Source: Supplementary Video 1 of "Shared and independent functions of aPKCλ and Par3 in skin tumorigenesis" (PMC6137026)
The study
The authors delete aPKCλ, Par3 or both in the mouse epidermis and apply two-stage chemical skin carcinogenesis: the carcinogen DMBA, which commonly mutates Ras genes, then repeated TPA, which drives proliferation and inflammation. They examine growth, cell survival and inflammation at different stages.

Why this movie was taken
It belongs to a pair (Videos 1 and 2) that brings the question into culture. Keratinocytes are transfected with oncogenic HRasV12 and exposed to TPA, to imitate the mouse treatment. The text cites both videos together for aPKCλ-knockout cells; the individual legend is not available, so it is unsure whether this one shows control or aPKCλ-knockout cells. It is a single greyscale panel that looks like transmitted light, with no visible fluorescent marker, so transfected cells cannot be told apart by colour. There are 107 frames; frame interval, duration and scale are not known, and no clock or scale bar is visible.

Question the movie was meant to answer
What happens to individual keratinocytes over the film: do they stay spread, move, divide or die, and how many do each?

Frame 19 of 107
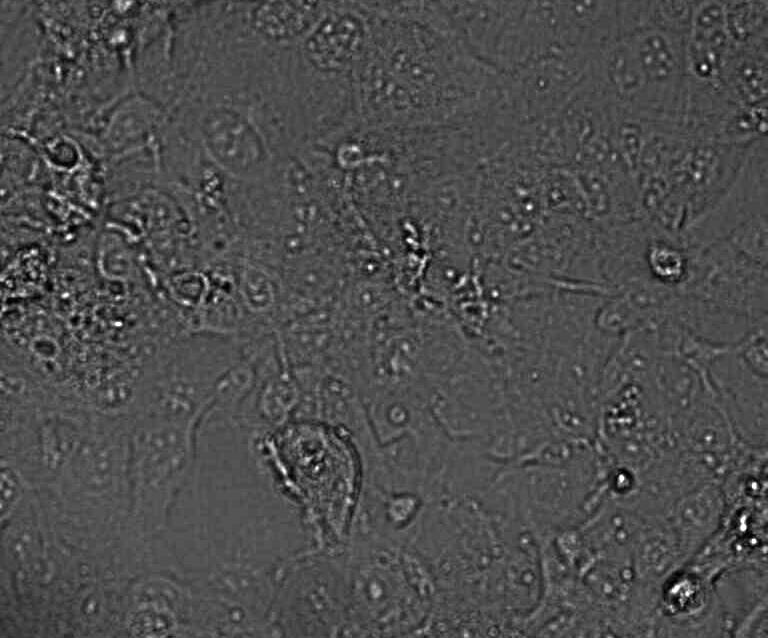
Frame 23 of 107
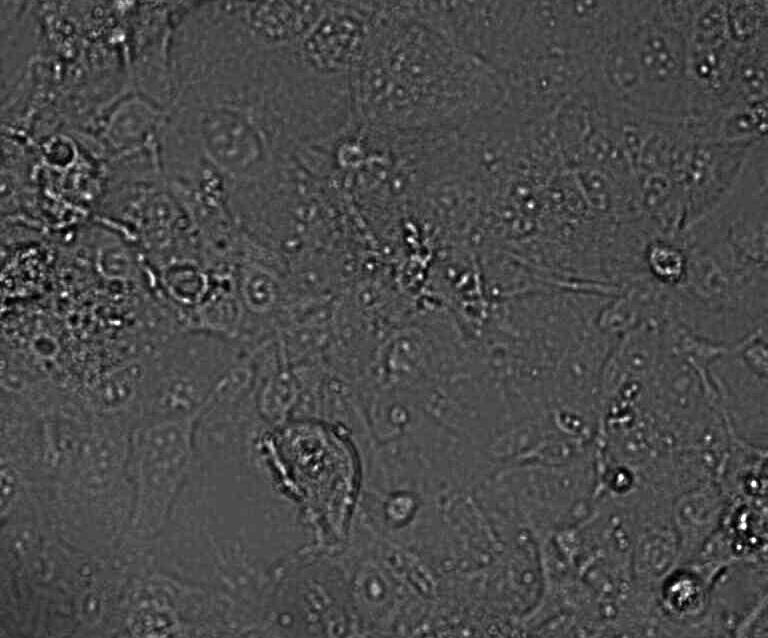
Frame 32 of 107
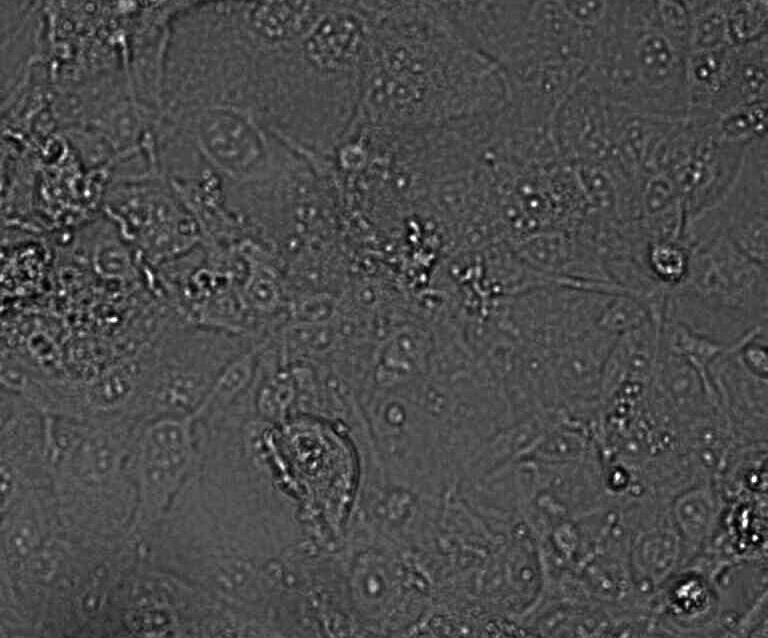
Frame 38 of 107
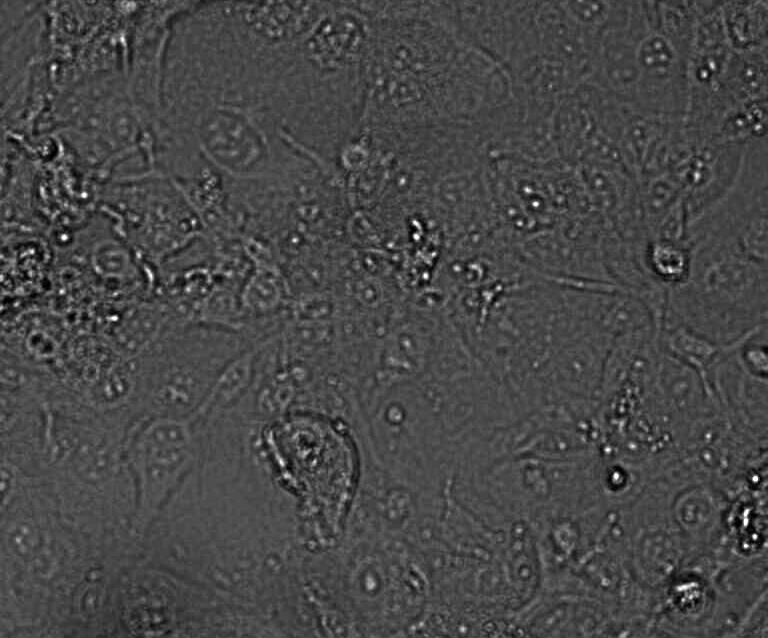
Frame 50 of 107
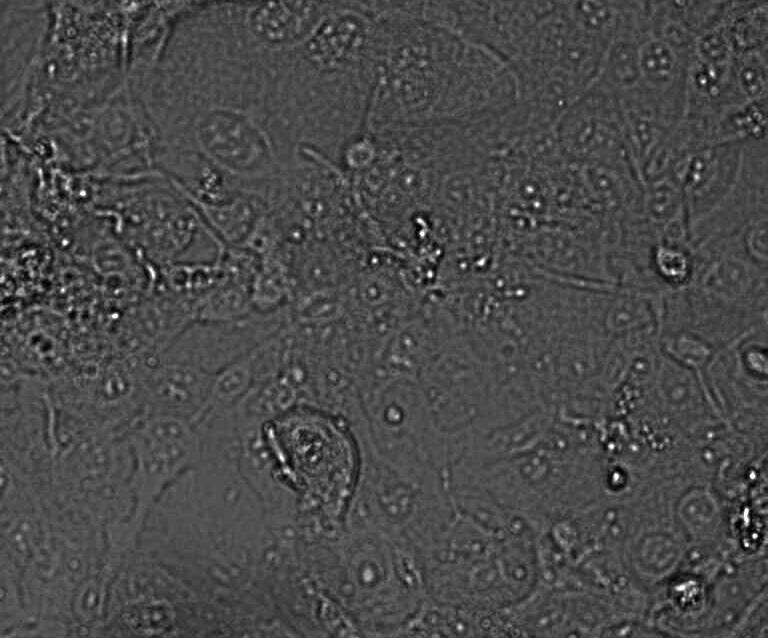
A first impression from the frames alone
A nucleus-like patch may pass through lobed, creased and stalked forms into one compact rimmed body: a possible slow cell collapse that the notes split up. Seen: a round patch with a concentric centre like a nucleus (about frames 19-28) becomes a pale, lobed body (31-55). It then creases into a hooked fold (58-67) and a branched, stalked piece (76-97), and ends as a small, sharply rimmed body without a visible stalk (102-107). The notes treat these stages as separate margins and folds. Inference: if one object is followed throughout, a small cell or the nuclear region of one is condensing and losing its links over most of the film. That would be the best candidate here for slow death, extrusion or terminal collapse, and it would weaken the statement that no cell changes fate. It begins soon after the neighbouring vacuole collapses, so the two may be linked. A lamella folding over an unrelated nucleus is the main alternative.

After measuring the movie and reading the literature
A control skin cell gathers itself without visibly dying
In the control film one small pale patch, probably a flat skin cell with its nucleus, folds over about an hour and a half into a compact body and loses a thin bridge to a second body above it, but nothing shows that it dies.

What cannot be tested comes first. This movie has no DNA, membrane or death marker, so neither the nucleus nor death can be proved; the rings that look like a nucleus are lost after about frame 47. The evidence is one object in one control movie.

Within that limit, the patch, lobed body, fold, stalked piece and rimmed body are probably one object. It is already present in frame 1 as an oval with two inner spots. Tracking it forward to frame 106 and back returns within 0.2 px of the start, and the inner bright spot of the later body, traced back from frame 80, lands in the concentric centre. Kymographs show no jump. At frames 36-46 the concentric centre lies inside the lobed body. These tests are supportive, not decisive: 30 of 120 random windows hold a correlation as high, and 23 of 238 tiles gain contrast at least 1.5-fold.

A check made for this version changed the picture. The stalk does not end in nothing: a second ringed, nucleus-sized body becomes clear at its upper end at frames 83-107, grown from a granule-bearing patch that lay beside the object earlier. No nucleus remains at the original place, but the lower body could be the trailing part of a cell whose nucleus is above. The inner spot stays below to frame 98 and nothing nucleus-sized is seen in the stalk, so I still prefer retraction of a nucleus-bearing cell, at about 60%.

Condensation and death are not shown. The outlined area goes down, up, down and up, and there are no blebs, fragments or sudden event. The neighbouring vacuole cannot have started it: the patch is changing at frame 13, while the vacuole opens at frames 24-28.

The legends say that these are control keratinocytes, HRasV12-transfected, starved and TPA-treated, at one frame per minute. The paper uses the videos only to support raised apoptosis in the knockout and does not describe this cell; no figure or supplementary figure shows it. In the knockout movie one already round body loses similar stalks, sharing only the last step.

Rounding with tethers after partial loss of adhesion is known in HeLa cells, though faster, and shrinkage can be reversible in neuronal cells. What is left is a modest correction: in this control movie at least one object changes shape profoundly, so it should not be scored as unchanged, nor as dead. A DNA dye, a caspase reporter and a longer film would decide.

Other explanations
1. One cell moving upward: the upper ringed body holds the nucleus, and the lower compact body is its trailing part or a piece left behind. About 20%. For: granule-bearing upper patch moves up from beside the object, and the ringed body appears at the far end of the stalk. Against: the inner spot stays in the lower body to frame 98 and nothing nucleus-sized is seen passing the stalk.
2. Early death (apoptotic shrinkage, pyknosis), about 10%. For: compaction, spots drawing together, lost links. Against: no blebs, fragments or sudden event; area gives no nuclear shrinkage. No marker, and the film ends too soon to exclude it.
3. A neighbour's lamella folding over an unrelated nucleus, about 9%. For: a dark edge enters from upper left at frames 28-40 and the rings fade. Against: spot and body edge move together; no nucleus left at the old place. Not excluded.
4. Focus, drift or gain artefact, under 1%.
Across these, passive pulling by neighbours may contribute: the left nucleus also drifts about 20 px right. Vacuole collapse as the trigger: the order is against it.

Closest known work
Nearest, opened: PMC10165398. Interphase HeLa cells that lose part of their adhesion round up by actomyosin remodelling, lose area and leave retraction fibres. Same: non-mitotic compaction with tethers. Different: enzyme-detached, labelled, about 15 min, full rounding. Left as new: only one slow example (about 90 min) in a TPA-treated primary keratinocyte culture, without a known cause.
PMC10329692 (opened): neuronal lines show shrinkage, retraction and nuclear condensation that can reverse; so these signs do not prove death.
PMC9359995 (opened): in apoptotic neurons nuclear size falls to about a third within about 30 min; no such fall is measurable here.
PMC1977240 (opened, a check, passages only): TPA effects on keratinocyte morphology and differentiation; no minute-scale single-cell sequence in what I read.
Not opened: PMC11471799, PMC10486482, PMC4069014.

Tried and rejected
The first whole-pixel tracker stuck in place; its positions and correlations were discarded. Tracking correlation as proof of identity was dropped: a quarter of random windows do as well. Contrast rise as a mark peculiar to this cell was dropped: 23 of 238 tiles rise at least 1.5-fold. Outlined area as a measure of condensation was dropped. 'No second nucleus' was narrowed to 'none at the old place' after the upper ringed body was seen. Vacuole-first order was rejected. Video 2 as a full repeat was rejected; its tile survey had no drift removal and is not compared. The left neighbour's track is poor before about frame 28. No sizes in µm: pixel size unknown.

